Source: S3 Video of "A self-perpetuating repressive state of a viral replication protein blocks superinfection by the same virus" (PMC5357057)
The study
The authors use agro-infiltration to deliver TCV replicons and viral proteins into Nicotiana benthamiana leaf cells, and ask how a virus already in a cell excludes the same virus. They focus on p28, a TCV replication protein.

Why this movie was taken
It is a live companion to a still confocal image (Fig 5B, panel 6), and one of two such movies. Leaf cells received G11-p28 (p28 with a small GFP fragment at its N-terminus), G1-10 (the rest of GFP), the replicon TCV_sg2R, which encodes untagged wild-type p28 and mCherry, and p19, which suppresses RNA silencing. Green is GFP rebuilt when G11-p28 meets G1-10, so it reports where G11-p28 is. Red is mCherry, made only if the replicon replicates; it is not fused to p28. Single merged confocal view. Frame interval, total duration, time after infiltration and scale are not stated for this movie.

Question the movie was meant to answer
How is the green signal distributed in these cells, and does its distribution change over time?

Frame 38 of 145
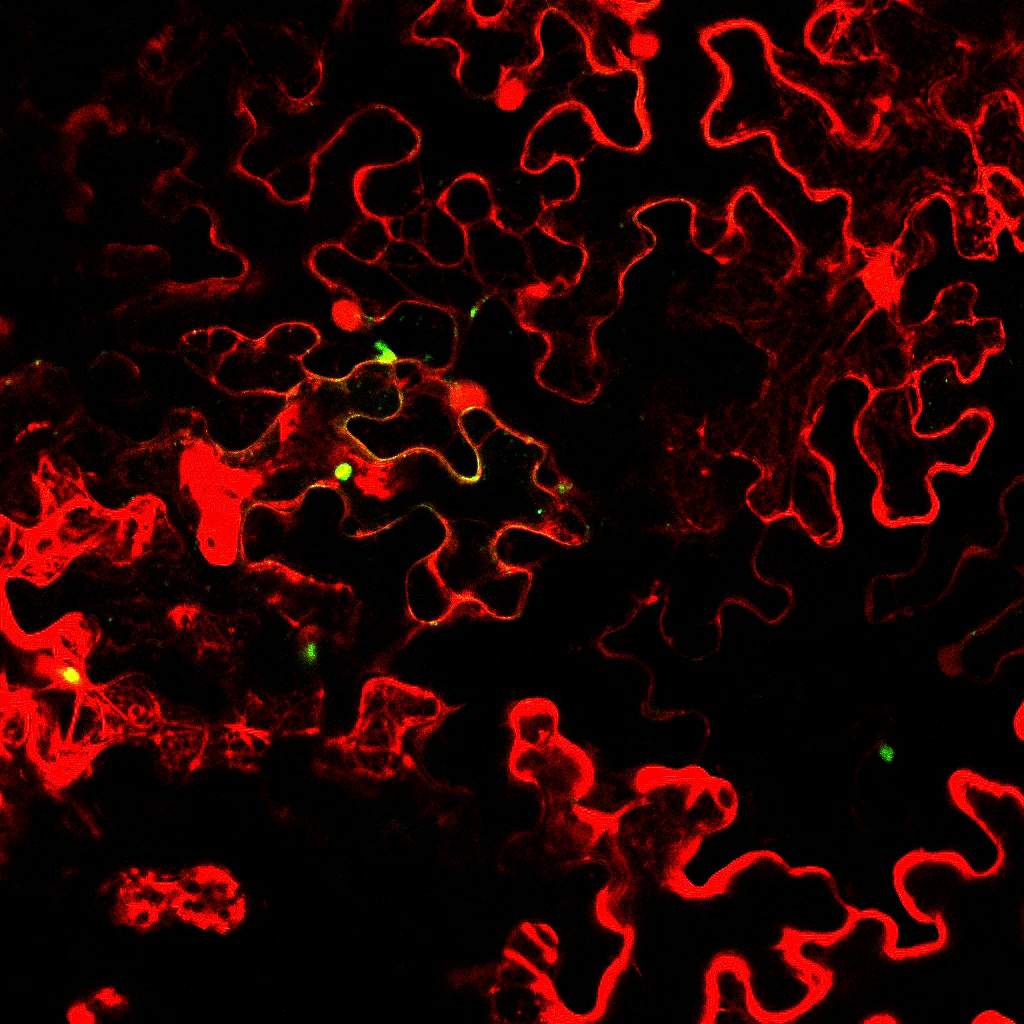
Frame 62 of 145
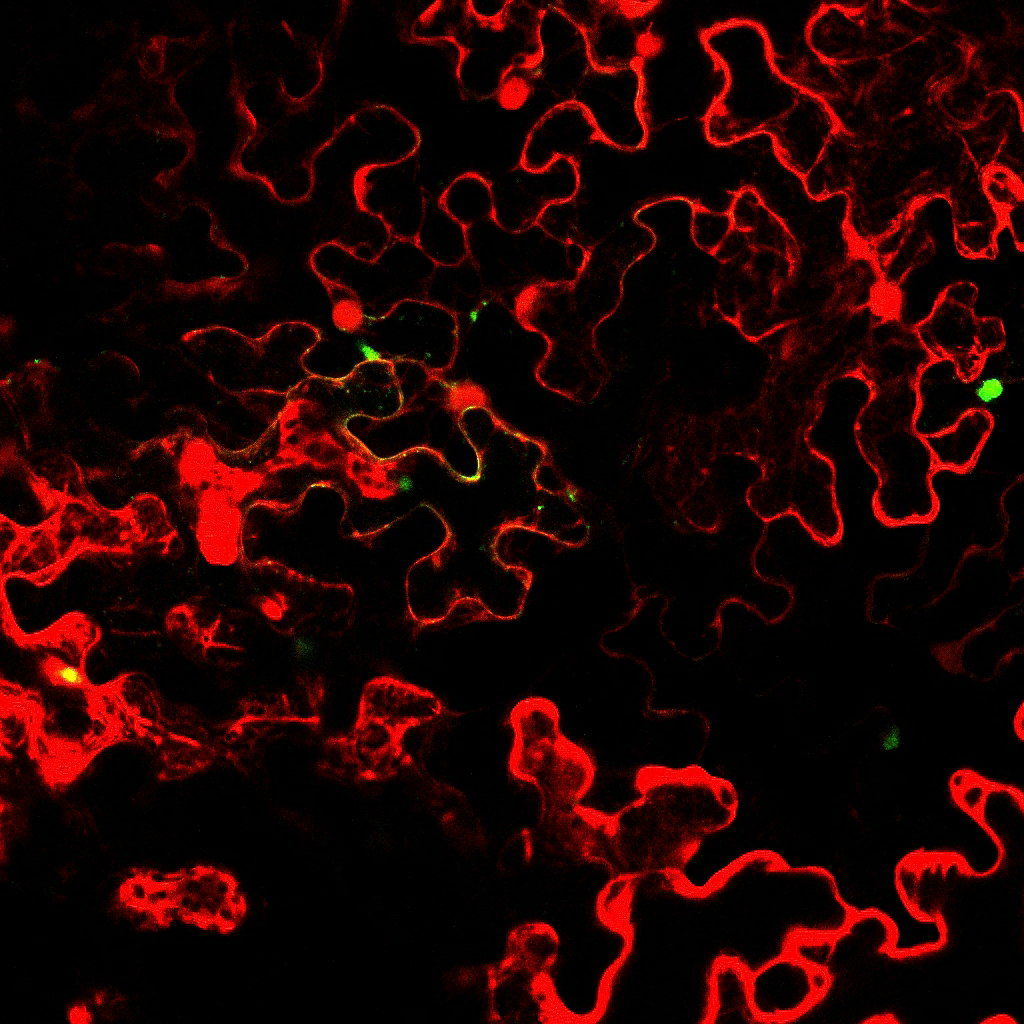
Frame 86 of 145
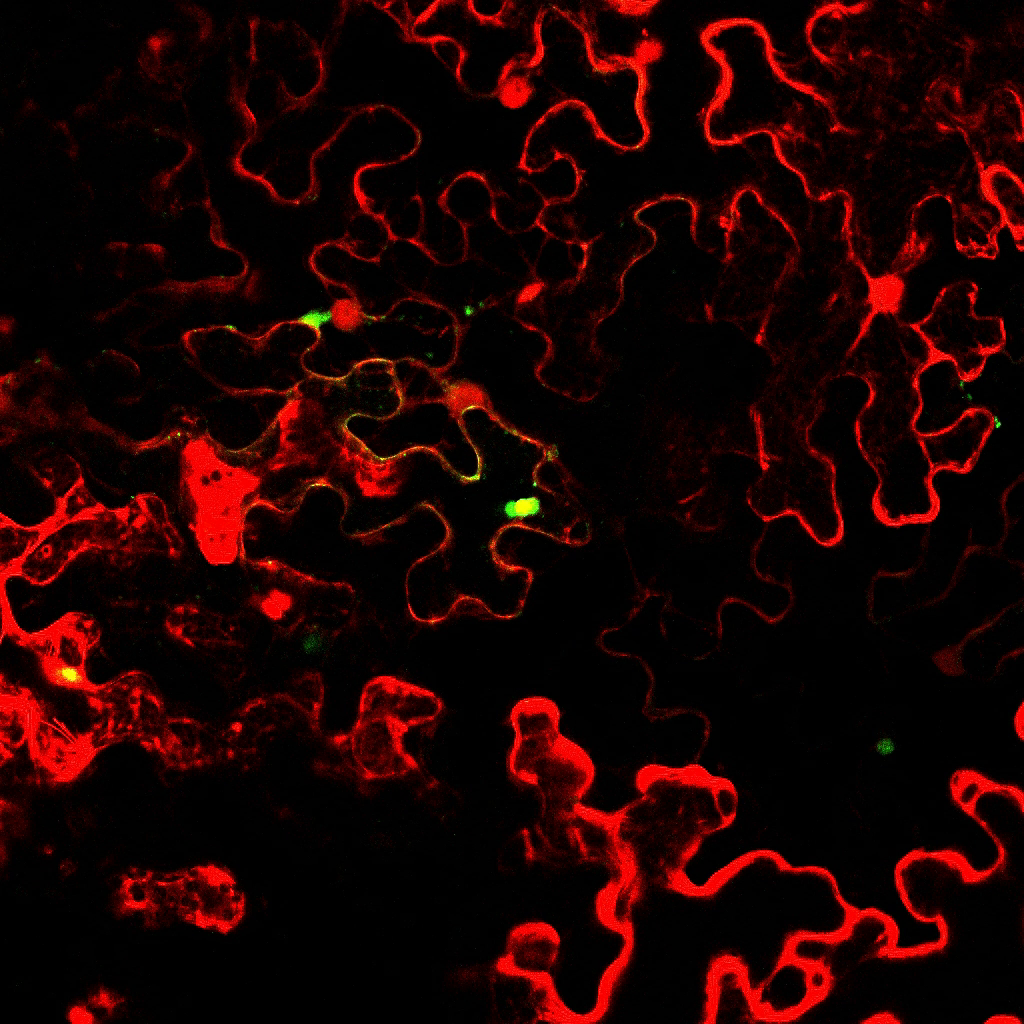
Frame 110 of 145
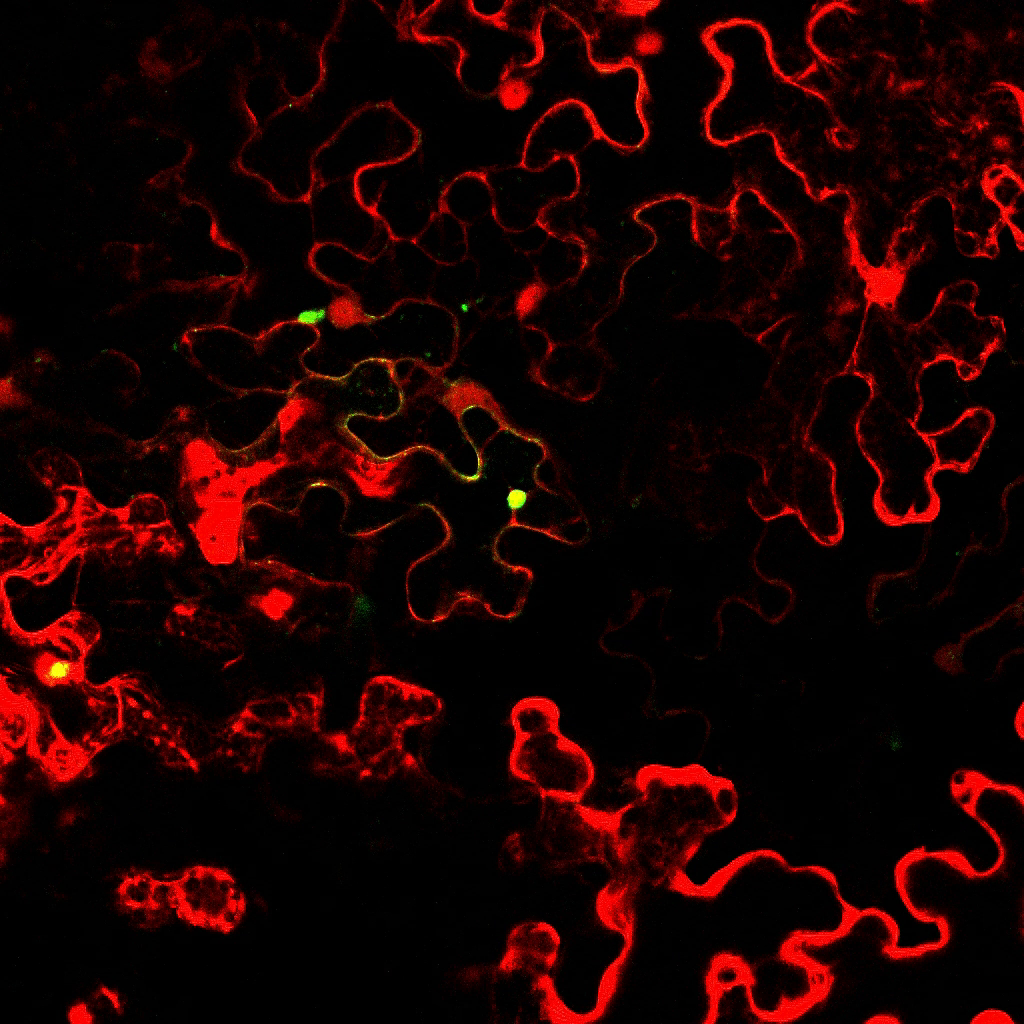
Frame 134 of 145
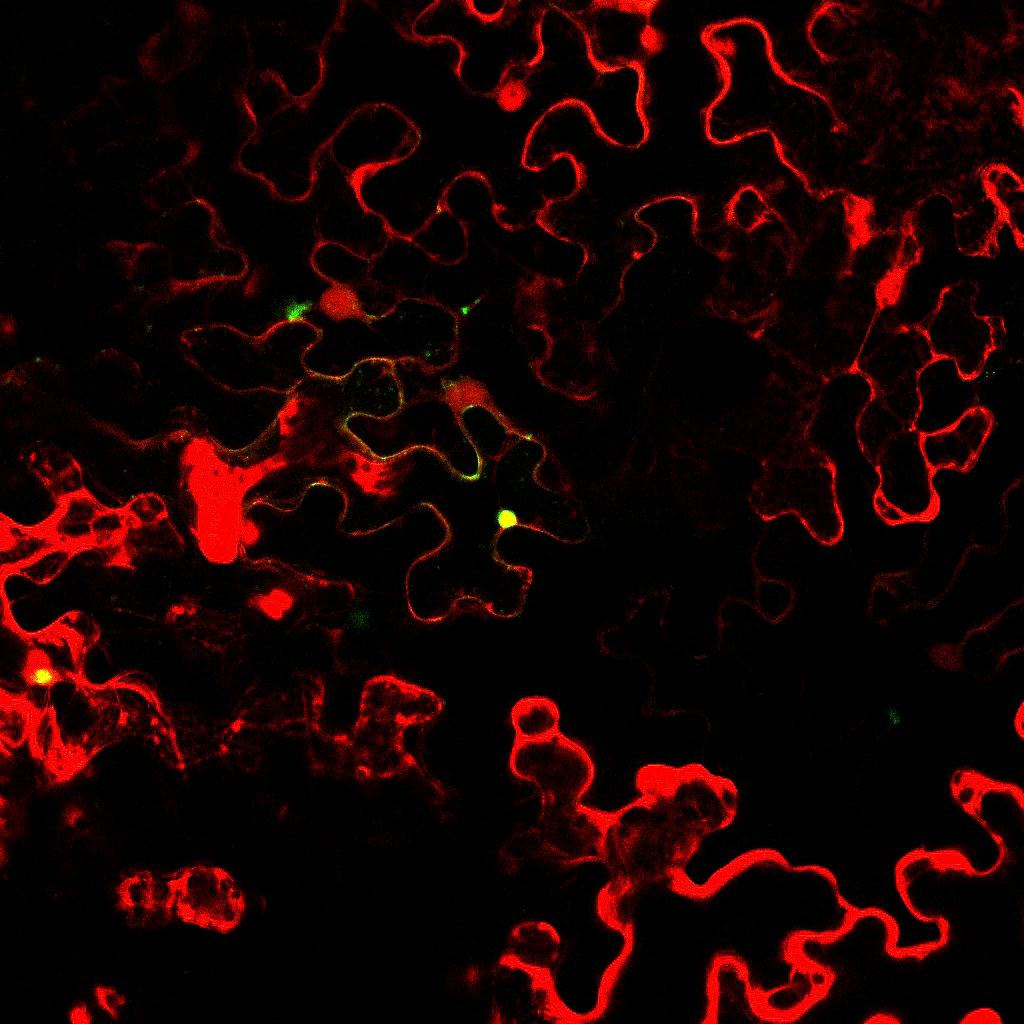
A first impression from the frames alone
G11-p28 units travel in convoy, line up, and end as one round body. Frames show a dim body at the edge of the mCherry-rich patch (62), a bright unit with fainter followers crossing the dark cell interior (77), three overlapping units in a row (86), an oval (99), and one round body (110-134). Streaming moves large inclusions in plant cells, but serial arrival followed by loss of separate outlines raises the possibility that p28 bodies capture one another and coalesce. The drop in visible area, and a faint second spot at 122, fit overlap or defocus at least as well. If real, repeated capture would give a way for a few dominant p28 inclusions to grow within a cell. That role is inference.

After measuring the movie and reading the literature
Three viral bodies becoming one: fusion not shown
In one plant cell a viral protein signal looks like a line of bodies that becomes a single round one, but with seven still exposures and overexposed green the movie cannot show fusion, and one moving body caught several times in a slow scan fits somewhat better.

Fusion of p28 bodies could not be tested in this movie, because the green signal is heavily clipped and only one plane was imaged. What follows concerns one event in one cell.

A bright p28-containing body crosses the central cell and settles against the cortex. The first reader saw a convoy that lined up and became one. The file contains 13 distinct exposures, each after the first repeated 12 times, so the story rests on seven. The shapes are real: a dim body; a bright disc with a dimmer one and haze behind it; three overlapping lobes; an oval; one roundish body. Three discs fit the lobed image far better than one (rms 17 against 62).

The reading I find most likely, at about 45%, is one body caught at several positions in a slow scan as it rose into focus. Extra discs lie along the path in both large steps. A faint spot seen after the supposed merger lies where the body had been one exposure earlier, and is gone in the next. The final body is no larger than one seen earlier in that cell.

Several measurements go against this. Disc spacing does not scale with distance travelled, and the oval is too stretched, and in the wrong direction, for its short step. Disc brightness is unequal. A three-copy model of the red signal gains little. Another moving body shows no clear repeat image in 0 of 3 steps, though these were short. The scan settings are not published. The cause is therefore inference.

Real bodies overlapping at different depths are about 30% likely. In S2 a touching pair moves together and is still two-lobed at the end, and a lone body more than doubles in visible area without a partner. Visible area is thus a poor guide to merging. True fusion is about 20% likely: two 15-px spheres would give the observed 19 px. Neither of the 2 companion movies shows a clear merger.

The source paper reports fast movement and shape change, and uses 'coalescence' for diffuse p28 gathering into inclusions; body fusion is not described in the passages read or indicated in Figs 3, 5 and 6. Live fusion of split-GFP viral bodies is already published for a birnavirus, so a real merger here would be a new case of a known kind.

Fast z-stacks, unsaturated and without averaging, would decide.

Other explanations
1. Two or three real bodies overlapping or passing at different depths, some leaving focus: about 30%. FOR: single plane; a lone S2 body goes from 97 to 229 px in 3 exposures without a visible partner; an S2 touching pair is still two-lobed at the end; automatic peak finding resolved it in 5 of 15 exposures, including the last 4; unequal brightness and uneven spacing in S3. AGAINST: tail at the previous position.

2. True coalescence: about 20%. FOR: round end state; two 15 px spheres would give 19 px and the end state is 19.1-19.6 px (three would give 22); uneven spacing and the oval are natural here. AGAINST: 15 px is from image 8, probably part out of focus; lobe widths in image 9 are 15.6-18 px, leaving little growth; no neck closing is sampled; the tail reappears in image 12.

3. One body changing shape: about 5%. FOR: the paper reports shape changes. AGAINST: the detached disc in image 8.

Drift and bleaching do not create the lobes.

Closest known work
Nearest: PMC7307154 (opened, passages). Split-GFP11-tagged birnavirus factories imaged live every 4 min; fusion and fission events counted; cytoskeleton dependence tested. Same: split-GFP viral bodies that move and join. Differs: animal dsRNA virus, replication factories, repeated events.
PMC5357057 (opened, source): p28 inclusions move, change shape, collect monomers; body fusion not claimed in passages read.
PMC5788904 (opened, passages): review by the same group; foci trap monomers.
PMC10473198 (opened, passages): CaMV P6 foci fall in number and grow; fusion inferred. PMC5670102 (opened, passages): review; P6 bodies move on actin and are proposed to coalesce.
Left as new if true: only that TCV p28 inclusions do this too. On this evidence, nothing is established as new.

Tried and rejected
- GFP conservation: not testable, clipped.
- Red as an unclipped stand-in: also clips; right-edge bodies have red 70-103 with clipped green against about 250 in the central body, so red is not bleed-through alone.
- Equal three-copy model in red: weak gain only.
- Red-green offset as a sign of sequential scanning: at most 1.5 px in the central body, uninformative.
- Constant ratio of disc spacing to step length: failed. My first draft read falling spacing as support for one moving body; that is withdrawn.
- Far-left moving body as a positive control for repeat images: 0 of 3 clear doublets, underpowered.
- S2 as a control for repeat images: most steps too short.
- S2 body followed by three pieces: identity uncertain, not used as proof of fission.

